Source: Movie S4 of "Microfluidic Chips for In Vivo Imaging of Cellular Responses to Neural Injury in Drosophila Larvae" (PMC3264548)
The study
The authors build microfluidic chips that hold living, intact third-instar Drosophila larvae still without conventional anaesthetics, and use them to film how neurons respond to injury over seconds to hours.

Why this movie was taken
It is part of the axonal transport experiments. Segmental nerves were crushed with forceps, and larvae were briefly held in a chip (gentle pressure plus CO2) for imaging at set times afterwards. This one is 3 hours after the crush. ANF-GFP, expressed in aCC and RP2 motoneurons with RRa(eve)-Gal4, labels dense core vesicles, seen as bright spots in a single greyscale panel. The label says distal stump, the part of the axon cut off from the cell body; the arrow shows that anterograde (away from the cell body) is to the right. Spinning disk confocal, 63x objective. The printed clock runs from 0.12 to 16.48 s; the caption gives 300 ms per frame, the methods about 200 ms. Scale bar 10 µm.

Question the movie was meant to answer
How do the labelled vesicles behave in the distal part of the axon at this time after injury?

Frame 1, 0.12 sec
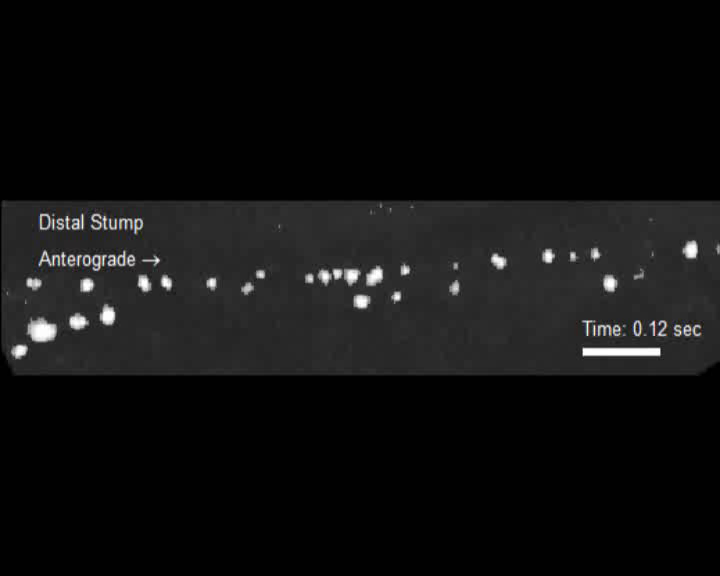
These are stretches of motoneuron axon in a segmental nerve, probably aCC and RP2, cut off from their cell bodies three hours ago. Normally the soma makes dense core vesicles and packs them with neuropeptide (here the ANF-GFP cargo). In fly motor axons kinesin-3 (Unc-104) brings them out of the soma and speeds the outward trip, while kinesin-1 and dynein keep axonal vesicles moving both ways [PMC12772503]. In uninjured larval segmental nerves they move at about 1 µm/s in either direction [PMC13102476], so 16 seconds is enough to see runs of many microns.

The crush ends supply from the soma, but the stump still holds its own vesicles, motors, tracks and, for a while, ATP. After this kind of crush, larval motor axons fragment within about a day [PMC3514318]. The movie asks whether the local machinery still works before then, and in which direction.

At this moment the stump still contains about thirty ANF-GFP puncta, strung in rows that trace at least two axon paths or branches. The cargo therefore has not all drained to the terminals. The biggest, on the side toward the cell body, is about 3.5 µm long. Dense core vesicles are only about 0.13 µm wide, so the large puncta are probably clusters, though blur and saturation enlarge every spot. A single frame cannot tell moving vesicles from stalled ones.

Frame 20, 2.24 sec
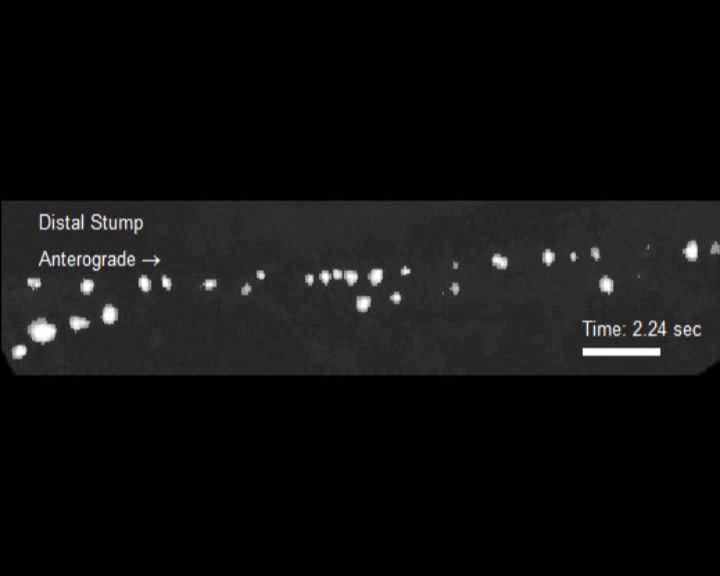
Most of the vesicle cargo in the stump is stalled, at least over these two seconds. A vesicle running at about a micron per second would have covered some 2 µm, yet almost every ANF-GFP punctum, large or small, keeps its place and its spacing from its neighbours. One bright punctum on the lower path toward the distal end shifts by about half a micron, but it rocks back and forth, which looks more like tethered jiggling than a motor-driven run. A weak punctum at the distal edge comes further into view from about 2 s, a possible short retrograde step.

Uninjured axons also hold paused vesicles, so this stillness could reflect ordinary capture, or motors disengaged, tracks disrupted or ATP falling after the crush. Chip pressure and CO2 might contribute. Dim single vesicles could still be moving undetected: only faint, flickering specks appear between the bright puncta, and I cannot link them into tracks.

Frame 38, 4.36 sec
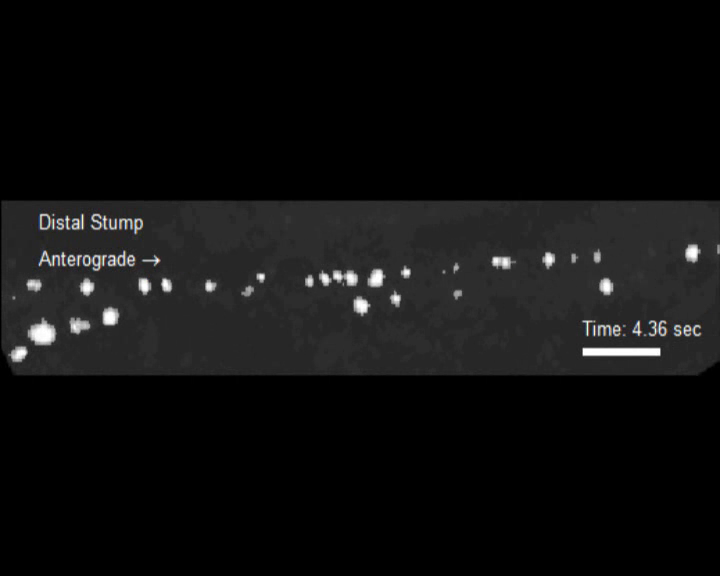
The stump's large vesicle clusters are still not being hauled anywhere: over another two seconds, nearly every ANF-GFP punctum keeps its place along the axon. They have shifted together by about 0.2 µm across the axon, so the nerve itself has probably moved slightly, while motor-driven travel would run along it. More than four seconds without a sustained run makes a brief pause less likely for these clusters, but cannot tell capture from lost motors, tracks or ATP.

The weak punctum at the distal edge has slipped back toward the terminals, so its earlier "retrograde step" now looks like local wobble. One punctum on the distal upper path has been a touching pair of lobes since the start, lying obliquely at first and now side by side along the axon. This supports the idea that bright spots contain several vesicles, which can shift against each other without travelling.

A faint speck shows just somaward of a mid-proximal punctum at 2.48 and again at 3.12, about 0.3 µm apart, and is absent between and afterwards. That is too little to call a vesicle leaving the cluster; one small vesicle flickering at the detection limit would look the same.

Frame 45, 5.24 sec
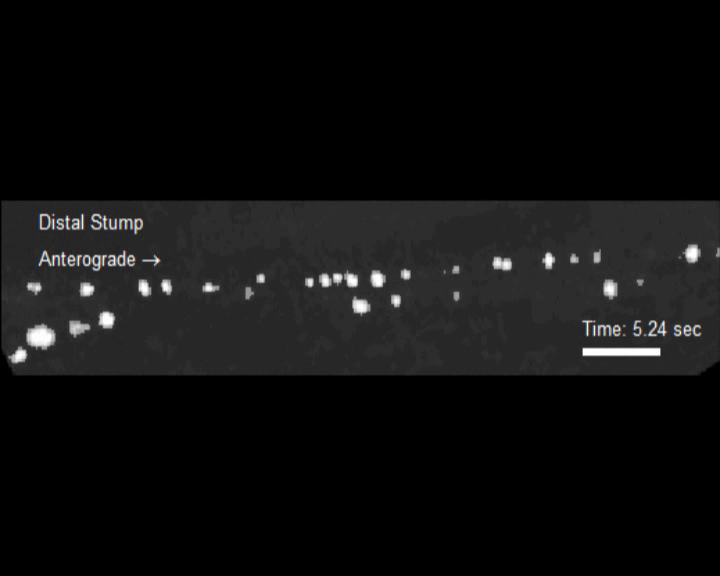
The stump's clusters still show no long-range transport, but two on the lower path creep in opposite directions. The printed clock steps from 4.48 to 5.0 in one frame, so it probably counts sixtieths and this interval is about 0.8 s. A bright ANF-GFP punctum near the proximal end edges roughly 0.4 µm toward the soma while its neighbours move mainly sideways with the nerve. The distal punctum that rocked earlier ends about 0.5 µm nearer the terminals. Shared drift cannot easily explain both. Residual kinesin and dynein tugging on tethered clusters could, as could passive wobble or local axon stretch; neither creep is yet a run.

A faint speck about 4 µm distal to that second punctum shows again at 5.0 to 5.24. It has flickered within about half a micron of this place since the first second, so it is probably one or two small stationary vesicles near the detection limit, not an arrival. The distal doublet remains two lobes, supporting the clustering idea.

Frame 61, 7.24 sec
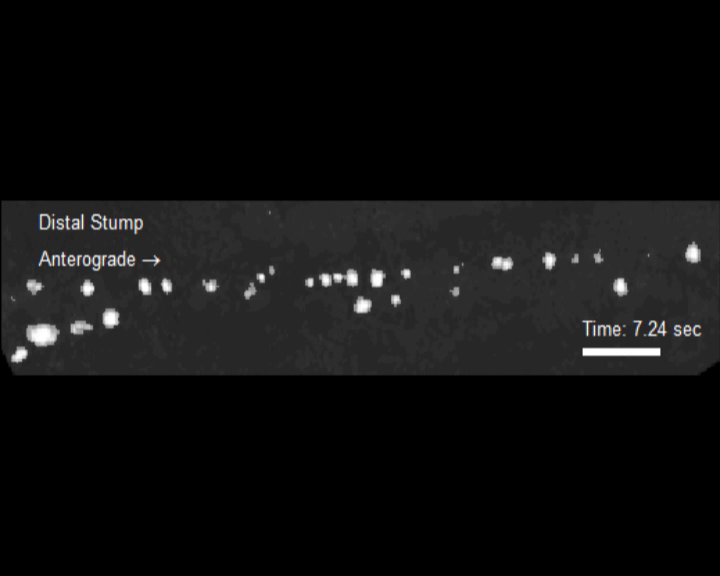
One vesicle cluster has now made the clearest directional movement so far: the distal punctum on the lower path, which earlier only rocked, advances about 1.3 µm toward the terminals. It creeps about half a micron by 6.12, nearly stalls, jumps about 0.75 µm between 6.48 and 7.0, then stops. The bright punctum on the upper path beside it barely moves, so shared drift cannot explain this. Kinesin could have pulled the cluster against a tether, which would mean that some motors, track and ATP still work here three hours after the crush. The jump, however, fits within a single 0.2 s frame step, well above the roughly 1 µm/s usual for these vesicles [PMC13102476]. A snapping tether or local axon recoil would suit that speed at least as well, and a stop-start micron is not a sustained run.

The proximal punctum that crept toward the soma has come back, so that creep now looks like wobble. The other clusters remain stalled. The faint speck ahead of the advancing cluster drops out around the jump and shows again at 7.12 near its old site, without being reached; several others flicker near fixed sites, giving no track.

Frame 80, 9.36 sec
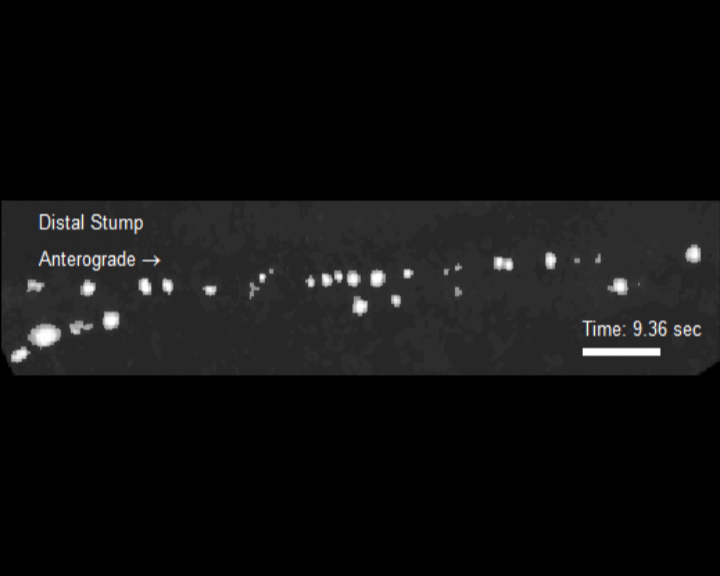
The stump's cargo is still trapped. The cluster that jumped toward the terminals gains no further ground: it holds its new position, slips about half a micron back toward the soma at 9.12, and recovers by the next frame. Processive transport would probably have carried it further, although vesicles in healthy axons also pause between runs. A cluster caught on a tether, perhaps with weak opposing pulls, fits well, and the earlier jump remains weak evidence for working kinesin.

At 9.36 that cluster shows a dim lobe on its soma side. One or a few vesicles may be peeling off or arriving, but one frame cannot decide. A mid-proximal punctum edges about half a micron somaward by 9.0, stretches that way at 9.12, then is compact again, so nothing visibly escapes.

Two small ANF-GFP puncta on the distal upper path have now faded to about half of their starting signal without moving, while other small puncta have kept theirs. Bleaching alone would not be so selective; they may be leaving focus or losing cargo. Elsewhere the large clusters keep their spacing. Faint specks, including one about 2.5 µm ahead of the jumped cluster, recur at fixed sites, more like stationary vesicles than passing traffic.

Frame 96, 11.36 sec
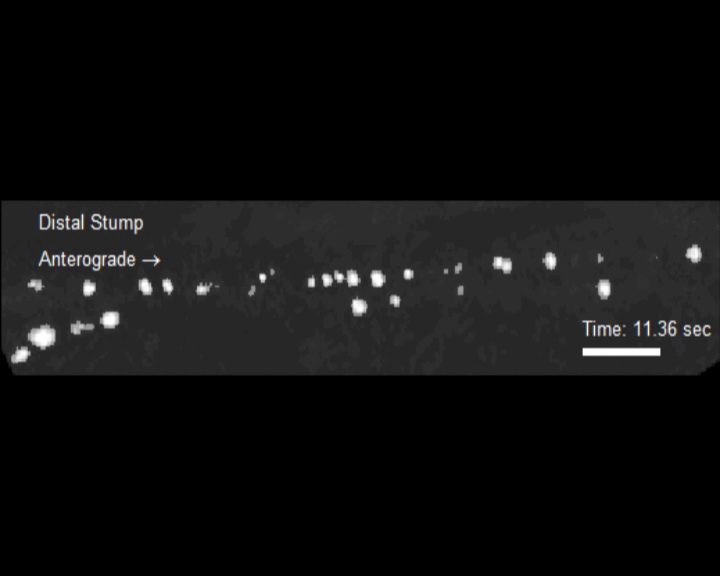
The cluster that earlier jumped toward the terminals now goes back about 2 µm toward the soma, the largest displacement so far. It retreats just over 1 µm by 10.12, regains about half a micron by 10.36, creeps back, then slips almost another micron after 11.12. Neighbouring ANF-GFP puncta hold still, so the nerve did not carry it. Dynein could be pulling, with kinesin resisting, but each retreat averages about 2 µm/s, twice the usual retrograde speed of these vesicles in fly motor axons [PMC13102476]. Elastic recoil of a tether therefore fits at least as well. The cluster has more than cancelled its earlier gains and now lies nearly 1 µm somaward of where it began: bounded shuttling, not delivery.

The dim lobe on its soma side disappears as the cluster moves onto that spot, so no vesicle visibly escaped there.

The mid-proximal punctum withdraws about 1 µm somaward between 10.0 and 10.24, and a dim speck is then visible just over a micron distal, staying put while the punctum sits back. This could be a vesicle left behind as a cluster splits. A speck also showed there for one frame at 5.12, during an earlier withdrawal, so it may instead be a small stationary neighbour that the punctum usually hides. Most other clusters remain stalled.

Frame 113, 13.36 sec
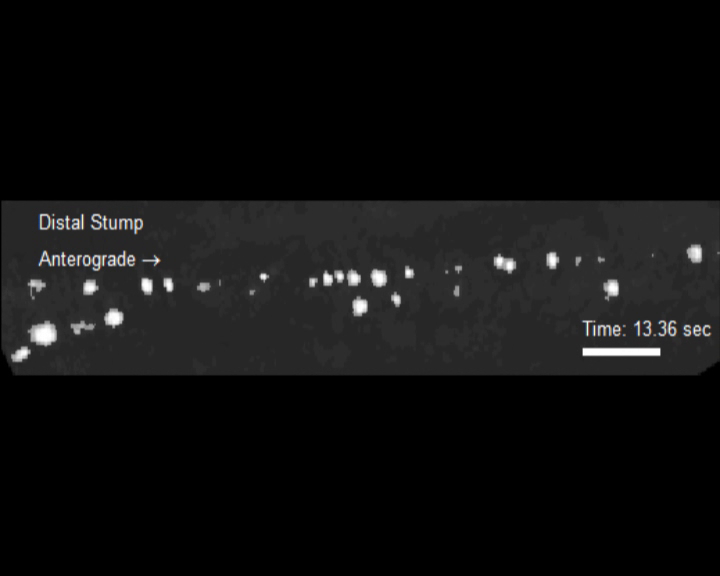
The mobile cluster is still trapped in a short stretch of the distal axon and has reversed again. It moves about 1.7 µm toward the terminals by 12.24, drops back nearly a micron in the next frame and loses the rest by 13.24, then jumps outward by about 0.8 µm at 13.36, for a net gain of just under 1 µm. The bright ANF-GFP punctum on the upper path beside it holds still. The outward leg, at about 2 µm/s, is as quick as the earlier retreats, so both directions look alike. Opposing kinesin and dynein on tethered cargo could produce this, as could a loose cluster being rocked passively.

The mid-proximal punctum behaves similarly, edging about 1 µm outward by 12.48 and then returning. Outward, it comes up against the dim speck distal to it; when it withdraws, the speck is again alone at the same place. That favours a stationary small vesicle or group which the punctum approaches and leaves, rather than one freshly shed from it.

A small punctum on the distal upper path, one of those that have been fading, vanishes and reappears at the same site, so it is a stationary group now close to the detection limit. The other clusters remain stalled, with no sustained run.

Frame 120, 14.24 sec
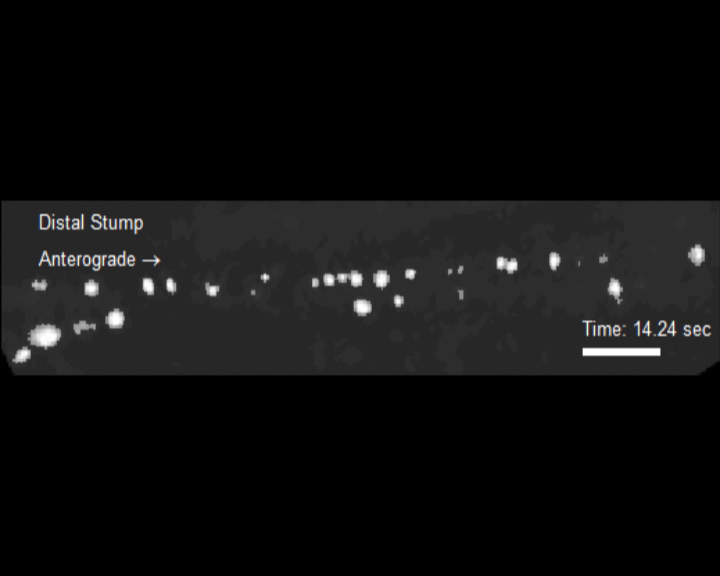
The stump's vesicle clusters remain trapped over this interval of about 0.8 s. Nearly all ANF-GFP puncta shift together by about 0.3 µm toward the terminals, which is the nerve drifting rather than transport. The cluster that shuttled earlier gains only about 0.2 µm beyond that drift. It edges outward until 14.12, then slips back, so its bouts of movement come with pauses, but in neither direction has it escaped. At 14.24 it carries a small dim bump to one side, across rather than along the axon; one frame is too brief to count as a vesicle leaving.

The mid-proximal punctum brightens, becomes compact and moves about 0.8 µm outward relative to its neighbours, with a small backward slip at 14.0. The speck ahead of it disappears as it approaches, as it did during the previous approach, and is probably hidden again rather than taken up. Outward movement here has reversed before, so a tethered cluster, pulled weakly by motors or rocked passively, still fits better than renewed transport.

The largest proximal cluster looks about half a micron longer than at the start of the interval. It was equally long at 9.36 and shorter between, so its outline is fluctuating, through small rearrangements inside or changes of focus.

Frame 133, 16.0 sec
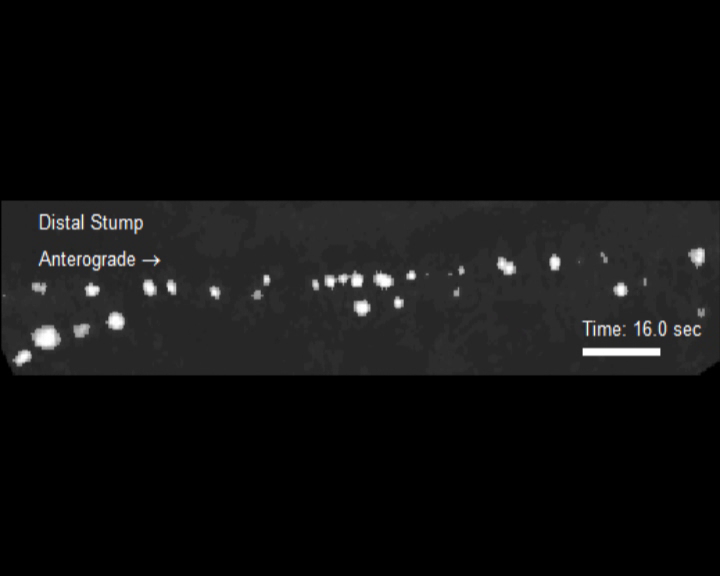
The stump still traps its large clusters, while two smaller-range shuttlers keep moving within short stretches of axon. The distal mobile cluster gains about 0.7 µm toward the terminals, mostly by 14.36, then slows and almost stops by 15.24, while the ANF-GFP punctum beside it on the upper path holds still. The dim bump on its side is a separate speck from 14.36, nearly 2 µm away across the axon. It stays there until 15.0 and then fades. A vesicle may have come loose, but it takes no path along the axon, so it could equally be a stationary neighbour passing through focus. Another faint speck shows about 2.5 µm ahead of the cluster at 15.48, where specks have recurred since early in the movie, so it is probably the same stationary material.

The mid-proximal punctum drops about 0.8 µm toward the soma at 14.48 and creeps further to 15.24. It then travels about 1.4 µm outward by 16.0, at about 2 µm/s. The speck distal to it shows again while it is withdrawn, so the two had not joined. Tethered cargo pulled by opposing motors, or rocked passively, still fits both clusters.

The largest proximal cluster shortens again, another fluctuation. A dim spot at the distal edge at 16.0 is too new to give a direction.

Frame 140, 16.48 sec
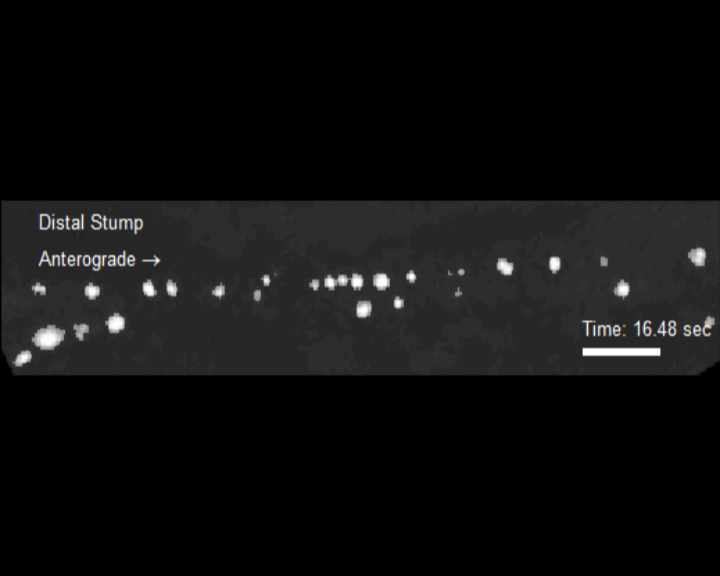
The stump's large clusters stay trapped to the end of the movie, but a dim punctum at the distal edge gives a brief hint of movement. In about 0.8 s it shifts roughly 1.5 µm obliquely, a little over 1 µm of it toward the terminals, then stops and slips back slightly, while the bright punctum nearby holds still. That pace is near 2 µm/s. It appeared abruptly where nothing was visible before and brightens as it moves, so it is also coming into focus, and part of the shift may be apparent. Kinesin on a small vesicle group could move it, yet clusters here have made similar excursions and returned.

The distal mobile cluster gains only about 0.2 µm. The speck ahead of it disappears and reappears at the same place, as a stationary vesicle near the detection limit would. The mid-proximal punctum moves about 0.6 µm further outward, with a slip on the way. It has now covered about 2 µm since 15.24, its longest excursion, but that only brings it back to within 0.3 µm of where it began.

Over these 16 seconds, the stump therefore shows stalled cargo with local, reversible shuttling. Some motor activity may survive, but no long run was resolved.

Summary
In an intact motor axon, the soma supplies dense core vesicles, kinesins carry them outward and dynein returns some. Three hours after the crush, this stump has only the vesicles, motors, tracks and ATP left in it. About thirty ANF-GFP puncta, many probably clusters, line at least two axon paths at 0.12, and most keep their order and spacing to 16.48. Their shared shift of about 0.7 µm toward the terminals and 0.8 µm sideways is probably nerve drift; two lower-path puncta mid-field lag by about half a micron, so neighbouring axons may slide slightly.

A few clusters shuttle locally. The distal lower-path cluster jumps outward between 6.48 and 7.0, slips about 2 µm somaward by 11.36, swings out and back before 13.36 and gains again after 14.24, ending about 1 µm outward beyond the drift. A mid-proximal punctum wanders by up to 2 µm, largely in the second half, and ends near where it began. A dim punctum at the distal edge comes into view and shifts outward in the last 0.8 s. Motors pulling on tethered cargo could explain this, as could passive rocking or recoil. I resolved no long run in either direction.

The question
At this time, most labelled vesicles in the distal stump are stationary; a few shuttle by a micron or two in both directions, and none is seen making sustained progress. Comparing 0.12, 5.24, 9.36 and 16.48 shows the stalled rows; the 6.48 to 7.0 jump and the 9.36 to 11.36 retreat show the reversals.

The study's other movies make the contrast clear. Before injury, vesicles run both ways among paused ones, some for more than 10 µm in about six seconds; in a proximal stump three hours after injury, many also move. Over 8 s the row of puncta keeps a correlation of 0.85 here, against 0.59 before injury and 0.63 in the proximal stump. Stalling is therefore not what these axons normally show, and holding the larva in a chip does not by itself stop transport. An effect of being cut off from the soma is likely, but these are single movies with different contrast, and there is no earlier time point here. Dim single vesicles may also move undetected.

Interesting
Mobility does not simply follow size. The distal mobile cluster, about 1.8 µm across, is among the larger third, the mid-proximal one is middling, and both the 3.5 µm cluster and many small puncta stay put. How each is tethered or lodged may matter more than its size. Confidence is low to moderate, with few movers. Tracking many axons with a membrane marker would show whether stalled cargo sits in swellings.

The distal lower-path cluster moves similarly fast both ways, near 2 µm/s, about twice the usual speed in larval nerves [PMC13102476], and remains confined. Opposing motors or an elastic tether could do this. The confinement is clear; the cause is a guess. In fly motor axons, losing kinesin-1 or dynein leaves vesicles stalled [PMC12772503], so loss of their activity is one candidate for the stalling. Faster imaging with a microtubule or mitochondrial marker would reveal passive rocking, and reducing kinesin-1, Unc-104 or dynein should dampen motor-driven shuttling.

About five puncta fade without travelling. One, between two bright lower-path proximal clusters, declines gradually from about 4 s to some 60% of its signal and becomes irregular; two small ones on the distal upper path fall to about a quarter to a third. Other small puncta do not fade, so bleaching alone is unlikely. Their vesicles may have dispersed, or they may have left focus, as one that partly recovers suggests. Confidence in dispersal is low. Z-stacks with summed fluorescence would separate these, and photoactivated ANF could trace any vesicles leaving.

